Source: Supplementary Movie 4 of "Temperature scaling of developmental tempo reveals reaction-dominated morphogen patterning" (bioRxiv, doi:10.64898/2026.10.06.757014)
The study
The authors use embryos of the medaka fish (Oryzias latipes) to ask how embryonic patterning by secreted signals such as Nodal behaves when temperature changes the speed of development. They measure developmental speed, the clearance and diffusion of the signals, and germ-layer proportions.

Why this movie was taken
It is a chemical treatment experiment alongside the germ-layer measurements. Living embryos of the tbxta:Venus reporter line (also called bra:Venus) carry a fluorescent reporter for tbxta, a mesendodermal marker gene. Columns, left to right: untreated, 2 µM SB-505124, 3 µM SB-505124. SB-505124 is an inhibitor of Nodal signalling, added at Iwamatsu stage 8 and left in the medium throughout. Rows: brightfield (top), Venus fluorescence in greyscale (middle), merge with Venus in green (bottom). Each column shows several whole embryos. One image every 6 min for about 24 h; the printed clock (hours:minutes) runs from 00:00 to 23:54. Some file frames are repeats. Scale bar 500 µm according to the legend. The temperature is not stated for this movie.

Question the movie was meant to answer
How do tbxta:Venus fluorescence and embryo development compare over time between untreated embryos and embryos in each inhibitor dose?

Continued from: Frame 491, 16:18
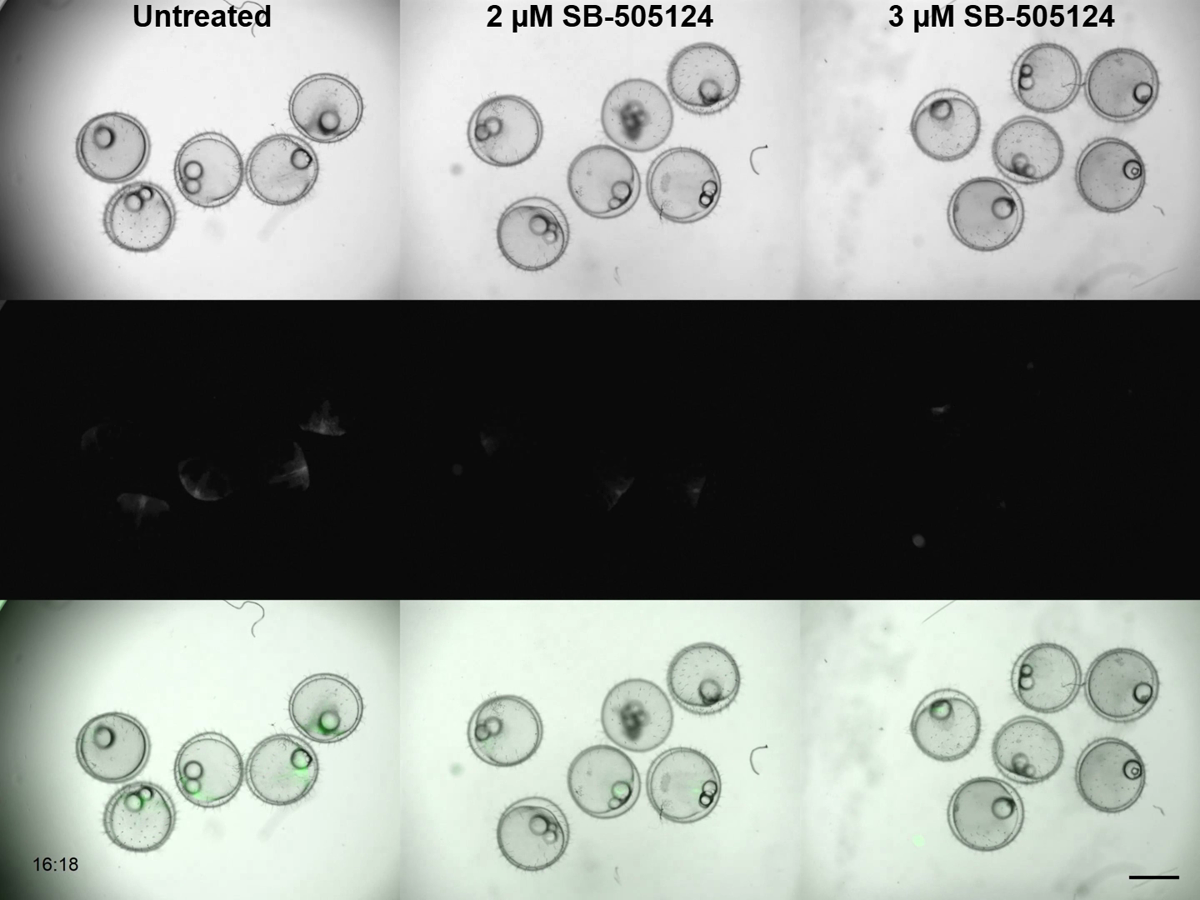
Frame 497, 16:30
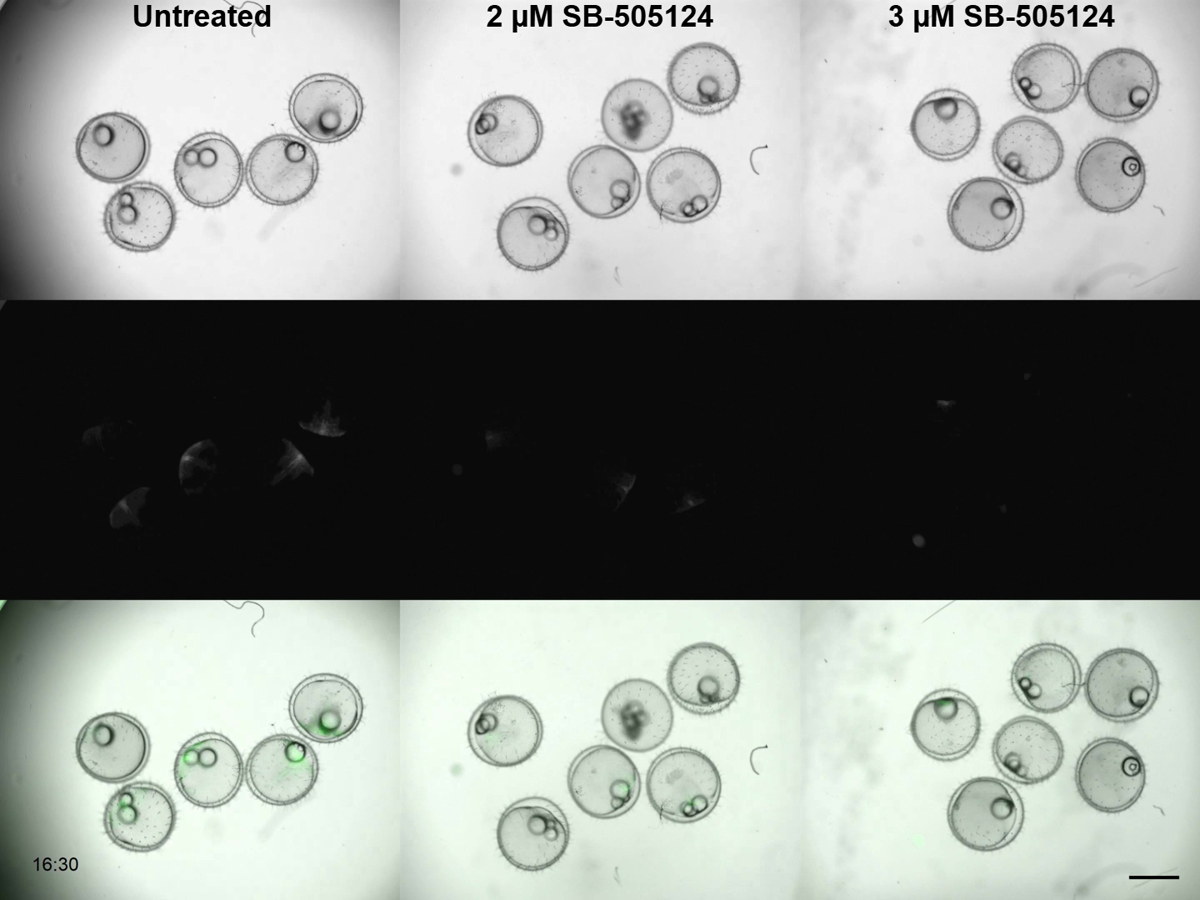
The untreated mesendoderm keeps its ring-plus-stripe layout while the embryos roll, which shows that tbxta:Venus marks a fixed pattern carried by the blastoderm. In the central embryo, the droplet pair swings from the left side to the upper left and the loop turns with it, still surrounding the droplets. The bright wedge now reads as a stripe running in from one rim and crossing the loop. Axial tissue leading away from the margin would look like this through a transparent egg, so it need not lie inside the uncovered area. The two lower embryos turn the opposite way, each carrying its marginal band and stripe together.

At 2 µM, the right-hand embryo rolls a fraction of a turn, its dense bar and small Venus wedge both following the droplets, so the wedge is real expression. At 3 µM, the leftmost patch stays short. Twelve minutes adds no clear growth at any dose; the treated domains remain small, whether through loss or delay.

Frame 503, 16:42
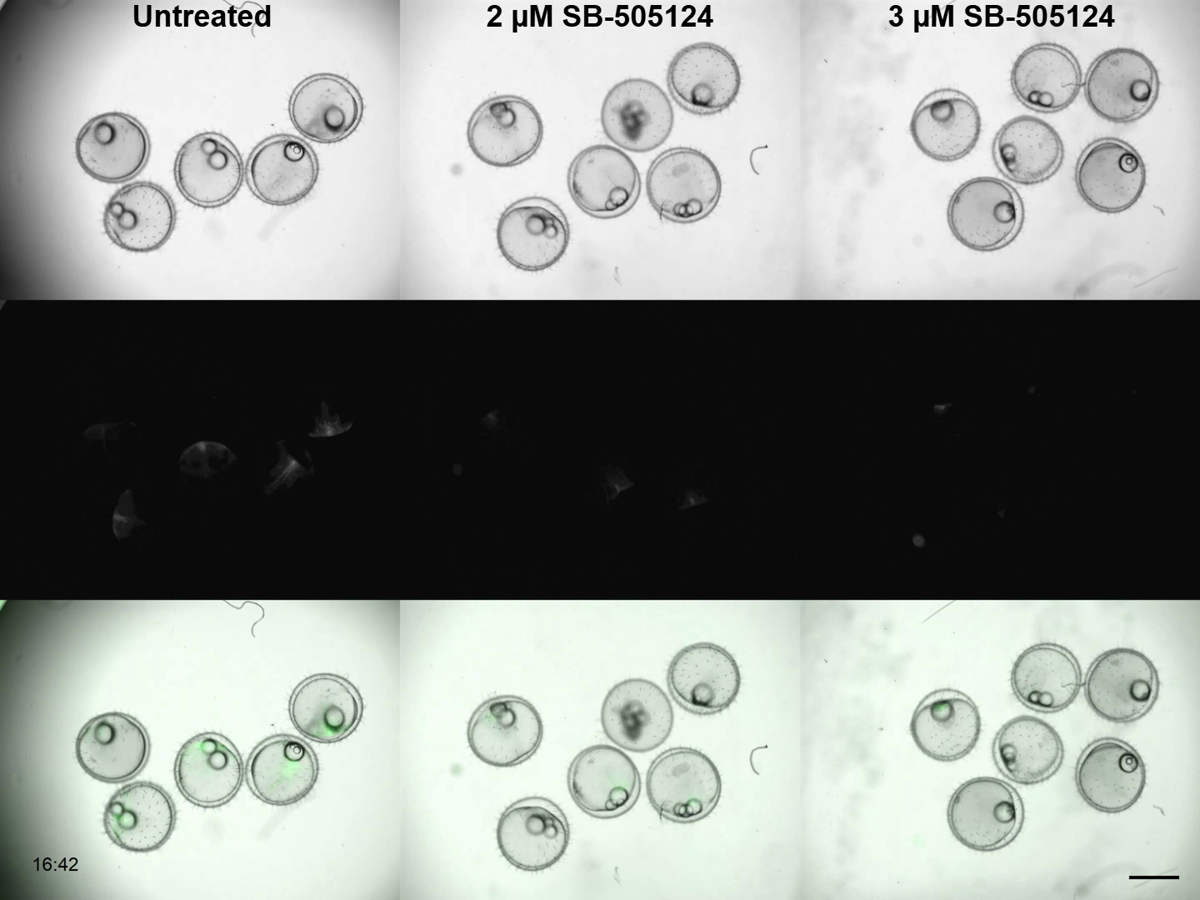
The untreated embryos keep rolling with their mesendoderm layout intact, and the new views strengthen the reading of a marginal ring joined to an axial stripe. In the central embryo, the droplet pair swings clockwise to the top and the tbxta:Venus loop turns with it, still joined by the short stripe. The lower-left embryo rolls the other way, carrying its band to near vertical. In the lower-right one, the stripe leading away from the droplets looks longer beyond the band, though tilt could reveal existing tissue just as well as new convergence and extension.

At 2 µM, the leftmost embryo's droplets also roll to the top, and its dim patch follows as a smaller, more concentrated spot. The central embryo's wedge opens into a small fan, so some axial mesendoderm probably survives. At 3 µM, the leftmost patch stays short, and the upper-left embryo's speck shifts with its rolling droplets. Because those droplets carried no signal earlier, the speck is better read as a few expressing cells near the margin than as autofluorescence. Dose ranking is unchanged.

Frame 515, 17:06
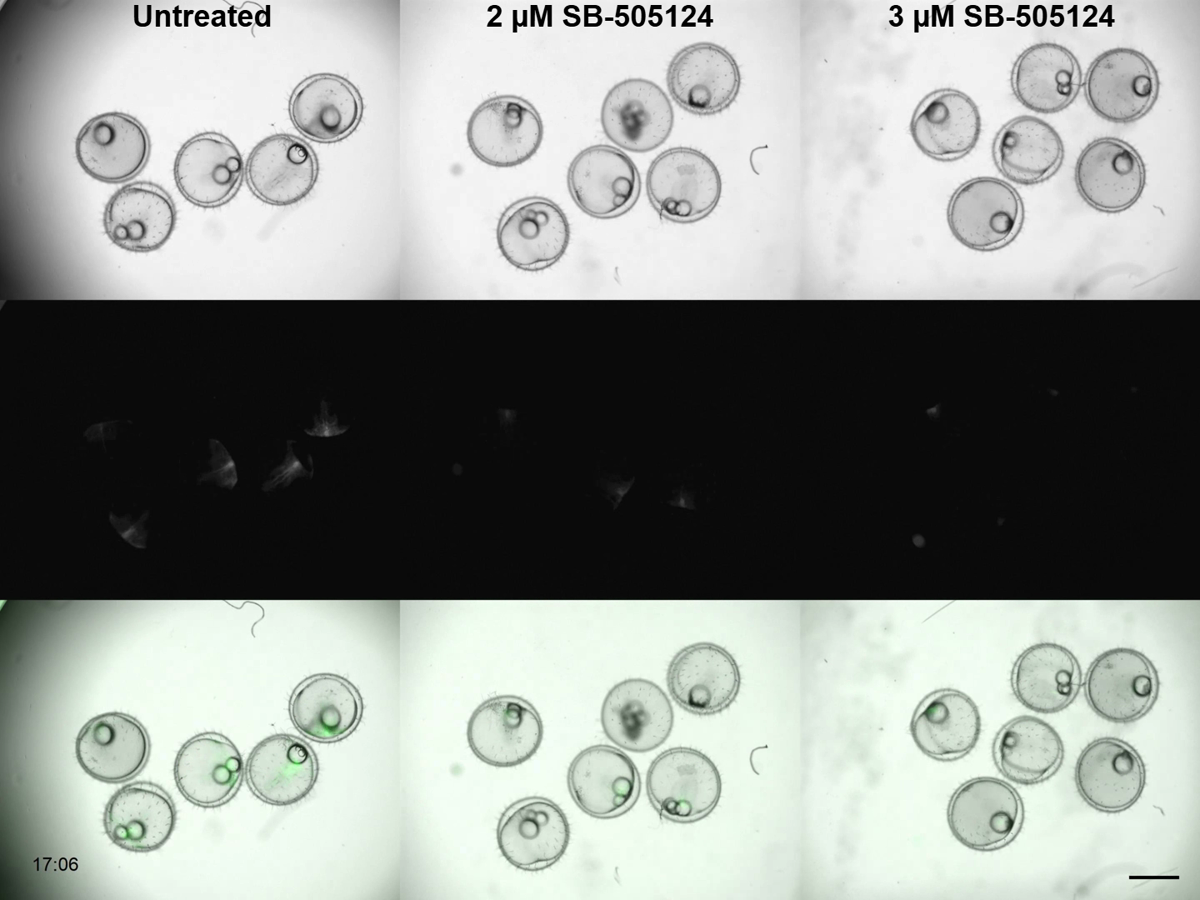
The embryos are mainly rolling, but the body axis is also beginning to show as tissue. In the lower-right untreated embryo, brightfield now shows a dark paired streak, first hinted at around 16:30, lying along its tbxta:Venus stripe. In the leftmost 3 µM embryo a grainy tongue of cells extends from beside the droplet, probably the same rudiment, so axis formation has started without much Venus.

The central untreated embryo turns about a quarter-revolution clockwise, taking its droplet pair to the right. Its Venus loop turns with it and narrows into a fan, with the bright stripe still joined to one rim. The lower-left embryo rolls the other way. The upper-right one barely turns and keeps a band with a pronged fan, probably margin plus internalised mesoderm, so its pattern is stable without any help from rotation.

At 2 µM, the leftmost embryo's concentrated spot opens into a faint bar trailing short streaks away from the margin, so its earlier compactness was partly viewing angle. In the lowest embryo, the edge opposite the droplets is notched by 17:06, like the contractile pinches seen since about 11:00.

At 3 µM, the leftmost patch becomes a small wedge, while specks in three others stay near droplets. The upper-left speck follows a large roll, yet no larger domain comes into view. Reduced mesendoderm remains the better reading.

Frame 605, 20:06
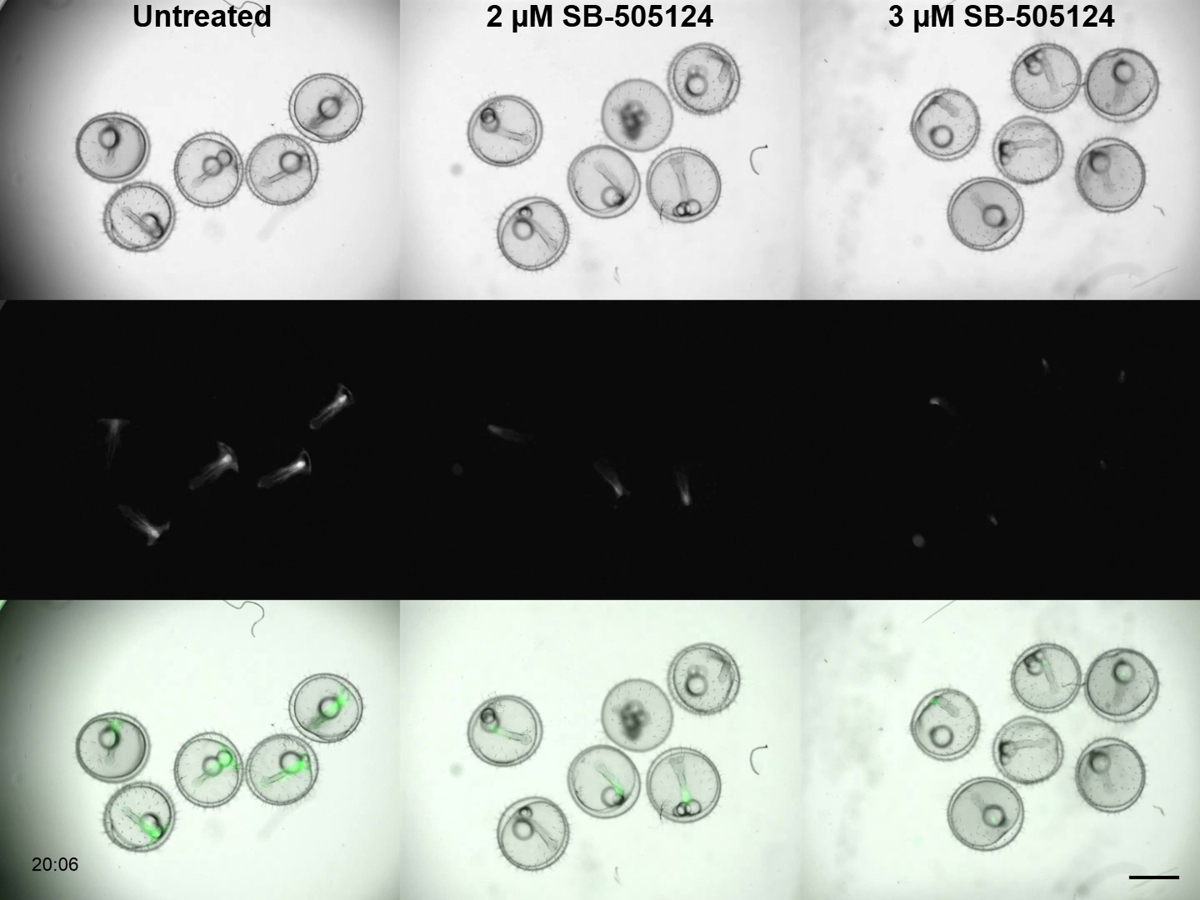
The untreated embryos are converging their mesendoderm toward the midline while the blastoderm margin closes around the remaining yolk. Their broad tbxta:Venus fans narrow into bright stripes with shrinking crossbars near the droplets. The brightest end probably marks the closing margin and future tailbud, the stripe the notochord. Turning contributes to the view, but narrowing occurs across several embryos and persists after the central one settles.

The embryonic axis becomes visible in brightfield at all doses over overlapping times. Untreated axes come into view between the start of this interval and about 18:42, several 2 µM axes from about 17:42–18:30, and 3 µM axes from 17:18 in the leftmost embryo to about 19:42 in the upper-right one. Rolling blurs these times, but any lag at 3 µM is modest. In the right-hand 2 µM embryo the axis forms between the droplets and the old dense bar, its head end reaching the bar. The bar began as scattered islands hours earlier, so it is probably a cell clump near the animal pole rather than the axis rudiment itself.

At 2 µM, three embryos carry dimmer, narrow Venus streaks, while two have axes without visible Venus, as does the central 3 µM embryo; unequal reporter inheritance is possible. At 3 µM, the leftmost keeps a short arc away from its large droplet, and four others only specks.

Axes without matching Venus weaken general delay as the explanation and favour reduced axial mesoderm, with neural tissue probably forming much of what remains.

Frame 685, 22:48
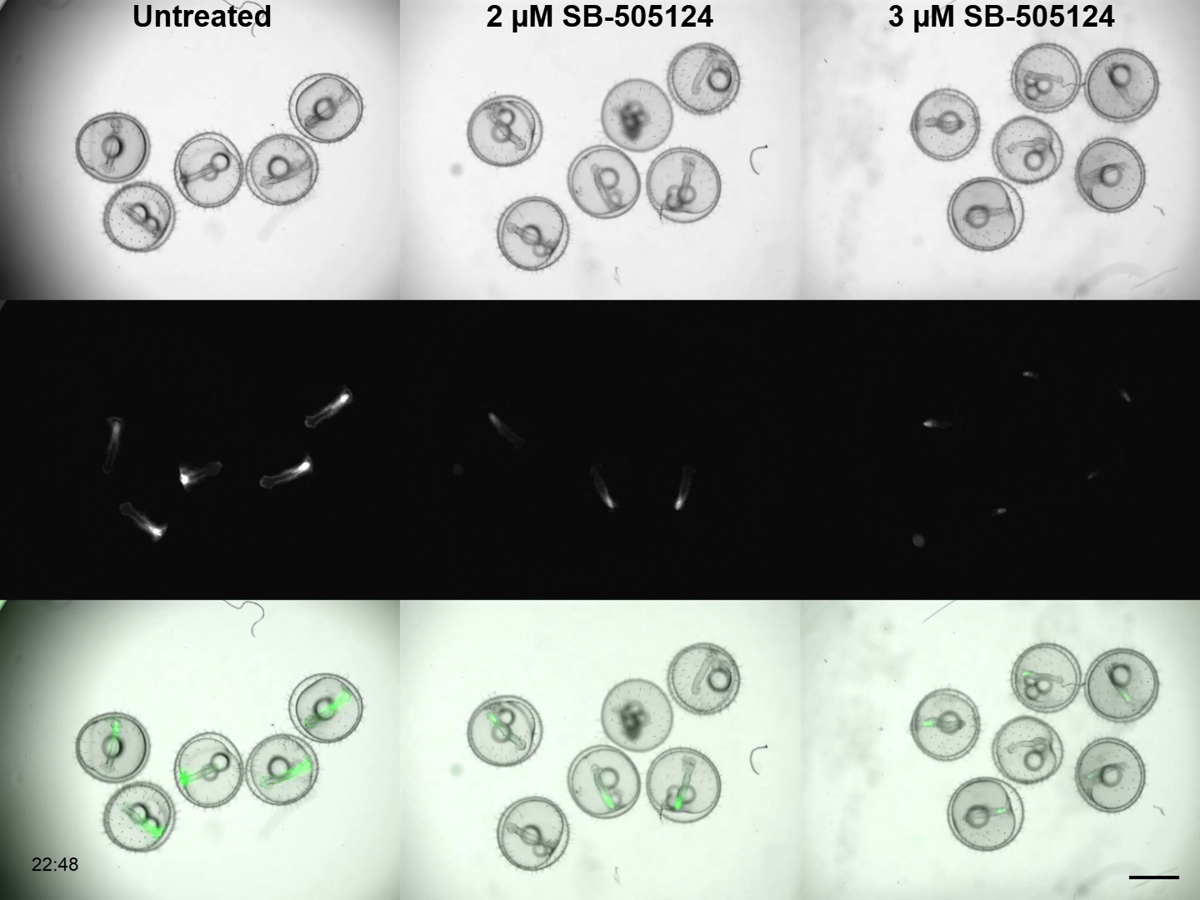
The untreated embryos are finishing gastrulation and gathering mesendoderm into a compact axis. Their tbxta:Venus crossbars shrink while one end stays very bright, fitting blastoderm margin closure into a future tailbud; in four of the five this end reaches the display's maximum, so its further rise cannot be read. The stripe tapers forward as a probable notochord domain, with fainter flanking edges. The central embryo turns more than a full revolution with this pattern intact.

At 2 µM, the same three embryos keep dimmer, narrow streaks, brightest at one end and on average about three-quarters as long as the untreated ones, while the other two still have axes without visible Venus. At 3 µM, the leftmost has a short streak at one end of its axis, and faint specks elongate in four others, reaching about a quarter of the untreated length. Several now lie along the axis, clear of the droplets, so they are tissue signal.

Every treated embryo has an elongated axis in brightfield, further weakening general delay. In zebrafish, SB-505124 at high dose removes head and trunk mesoderm, and the related inhibitor SB-431542 removes axial tbxta (PMC1851950). Wnt and Fgf maintain tailbud tbxta in fish, so similar inputs probably sustain this posterior remnant.

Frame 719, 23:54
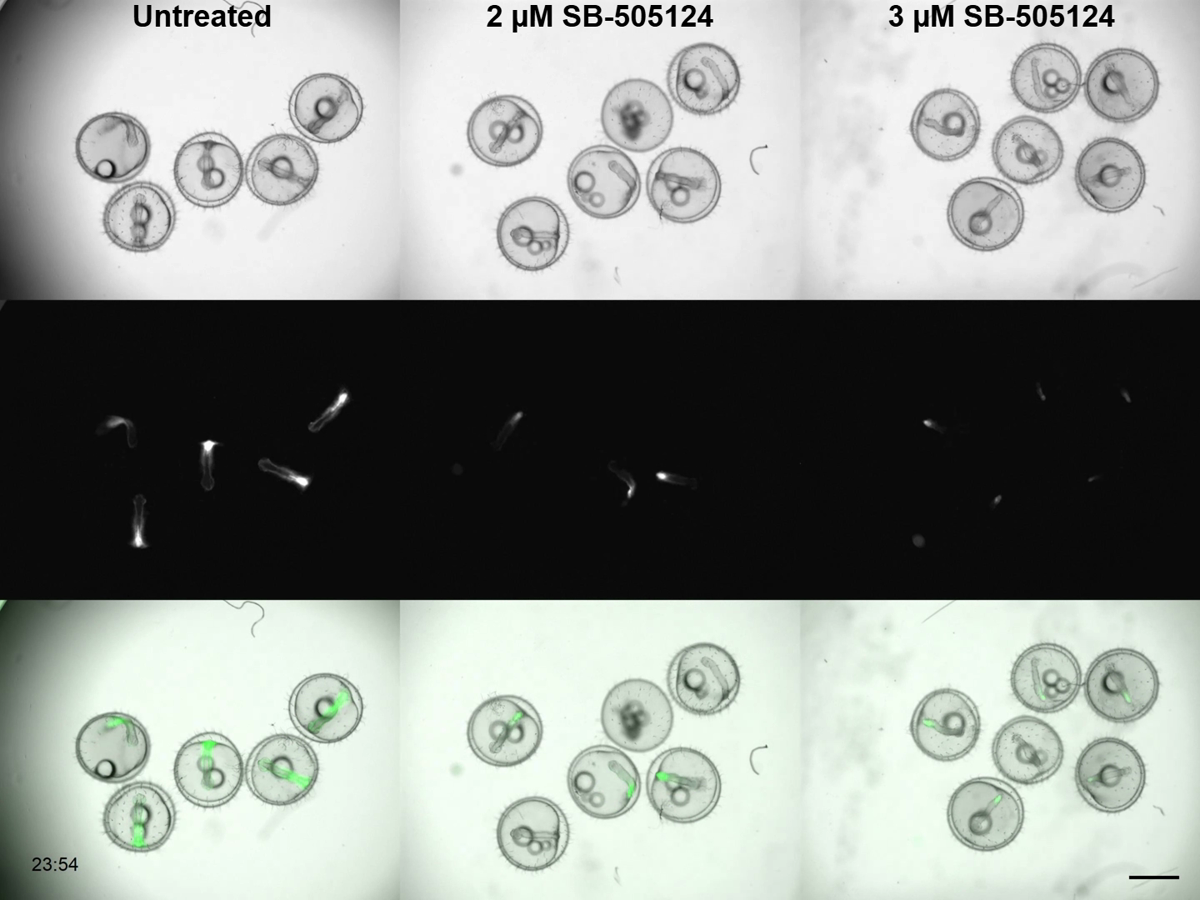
The untreated embryos keep rolling with their compact axes, ending the movie with mesendoderm concentrated in the probable tailbud. Little new patterning appears. tbxta:Venus stays brightest posteriorly, where only small crossbars remain in some embryos, so margin closure is probably nearly complete. Forward of this, two fainter edges continue into a rounded outline at the opposite end of the axis, probably the head rudiment. Long-lived Venus in flanking or prechordal mesoderm, or light scattered at tissue borders, could explain it, so it need not mean active tbxta there.

At 2 µM, the same three embryos carry streaks about two-thirds as long as untreated ones; the right-hand one swings about a quarter turn, its streak moving with the axis and its posterior end now as bright as the display allows. At 3 µM, five embryos retain only posterior remnants, under a third of the untreated length, even as several axes change orientation. Integrated signal falls further, to roughly a third at 2 µM and a tenth or less at 3 µM; saturation in untreated embryos means the true drop is probably larger.

The reduction thus persists to the end across many viewing angles. Partial, dose-dependent loss of Nodal-supported mesendoderm fits best, with epiboly and axis formation largely spared. Variation among siblings, without a reporter-negative check, limits the comparison.

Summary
Medaka embryos spread a blastoderm over the yolk while signals at its margin induce mesendoderm, reported by tbxta:Venus. They began as small caps (00:00) that thinned and began epiboly from about 06:12, reaching about mid-yolk by 09:12–09:36 in untreated, 2 µM and 3 µM eggs alike. From about 08:54, many embryos turned within their chorions; moving pinches of the outline, plain from about 11:00, point to blastoderm contractions as the driver. Venus became convincing in untreated embryos by about 10:42–12:06. By 13:36 one untreated embryo showed a marginal band joined to an axial stripe, and by 16:06–16:30 a ring-plus-stripe layout was clear, probably margin and future notochord. By 20:06, convergence and margin closure had narrowed this to a stripe, brightest at the presumed tailbud end and still so at 23:54. Nodal normally induces much of this tissue through Smad2/3. With SB-505124, epiboly, turning and axis formation continued, but Venus was narrower and dimmer at 2 µM and mostly reduced to short posterior remnants at 3 µM. One 2 µM egg never developed. Residual Nodal, Wnt or Fgf activity probably sustains the remnants.

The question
The movie answers partly: the dose trend is clear, its cause less so. All groups were dark at 00:00 and 05:24. Venus appeared late as well as weakly at 3 µM: about 11:48 in one embryo, but only between 14:18 and 18:00 in four others. At 16:30, all five untreated embryos had Venus, most in large domains; three 2 µM embryos had small fans, and one 3 µM embryo had a clear short patch. At 23:54, all five untreated embryos had long Venus-positive axes. Three of five developing 2 µM embryos had streaks averaging about two-thirds of that length, and five of six 3 µM embryos had remnants under a third of it. The leftmost untreated embryo was dim enough to overlap the brightest 2 µM one in total signal, and most untreated embryos saturated the display. Every developing embryo formed a visible axis, with at most a modest lag at 3 µM, which argues against general delay. Small numbers, rolling, unknown reporter inheritance and no stated vehicle control limit attribution to Nodal; later defects were not followed.

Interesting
First, turning starts near early epiboly, reverses in some embryos and occurs at both doses, together with inward pinches that shift around the outline. It suggests contractile activity that does not need full Nodal signalling. I am confident of the turning and the shape changes, fairly confident that one drives the other; faster imaging with calcium or myosin reporters, or a contraction blocker, would test it.

Second, Venus at 3 µM survives mainly at one end of the axis, probably the tailbud. Posterior tbxta may depend less on Nodal than axial tbxta, in line with zebrafish embryos treated with the related inhibitor SB-431542, which lack axial tbxta expression (PMC1851950). The location is fairly secure, the mechanism a guess; phospho-Smad2 staining, notochord and tailbud in situ hybridisation, and combined Nodal with Wnt or Fgf inhibition would separate residual Nodal from other inputs.

Third, two 2 µM embryos and one 3 µM embryo formed axes but never rose above background, matching the dead egg, while every other treated embryo gained signal. This all-or-none split departs from dose order, so those three may lack the transgene; variable drug response is also possible. I favour missing reporter, with moderate confidence; genotyping each embryo alongside endogenous tbxta in situ hybridisation would decide.

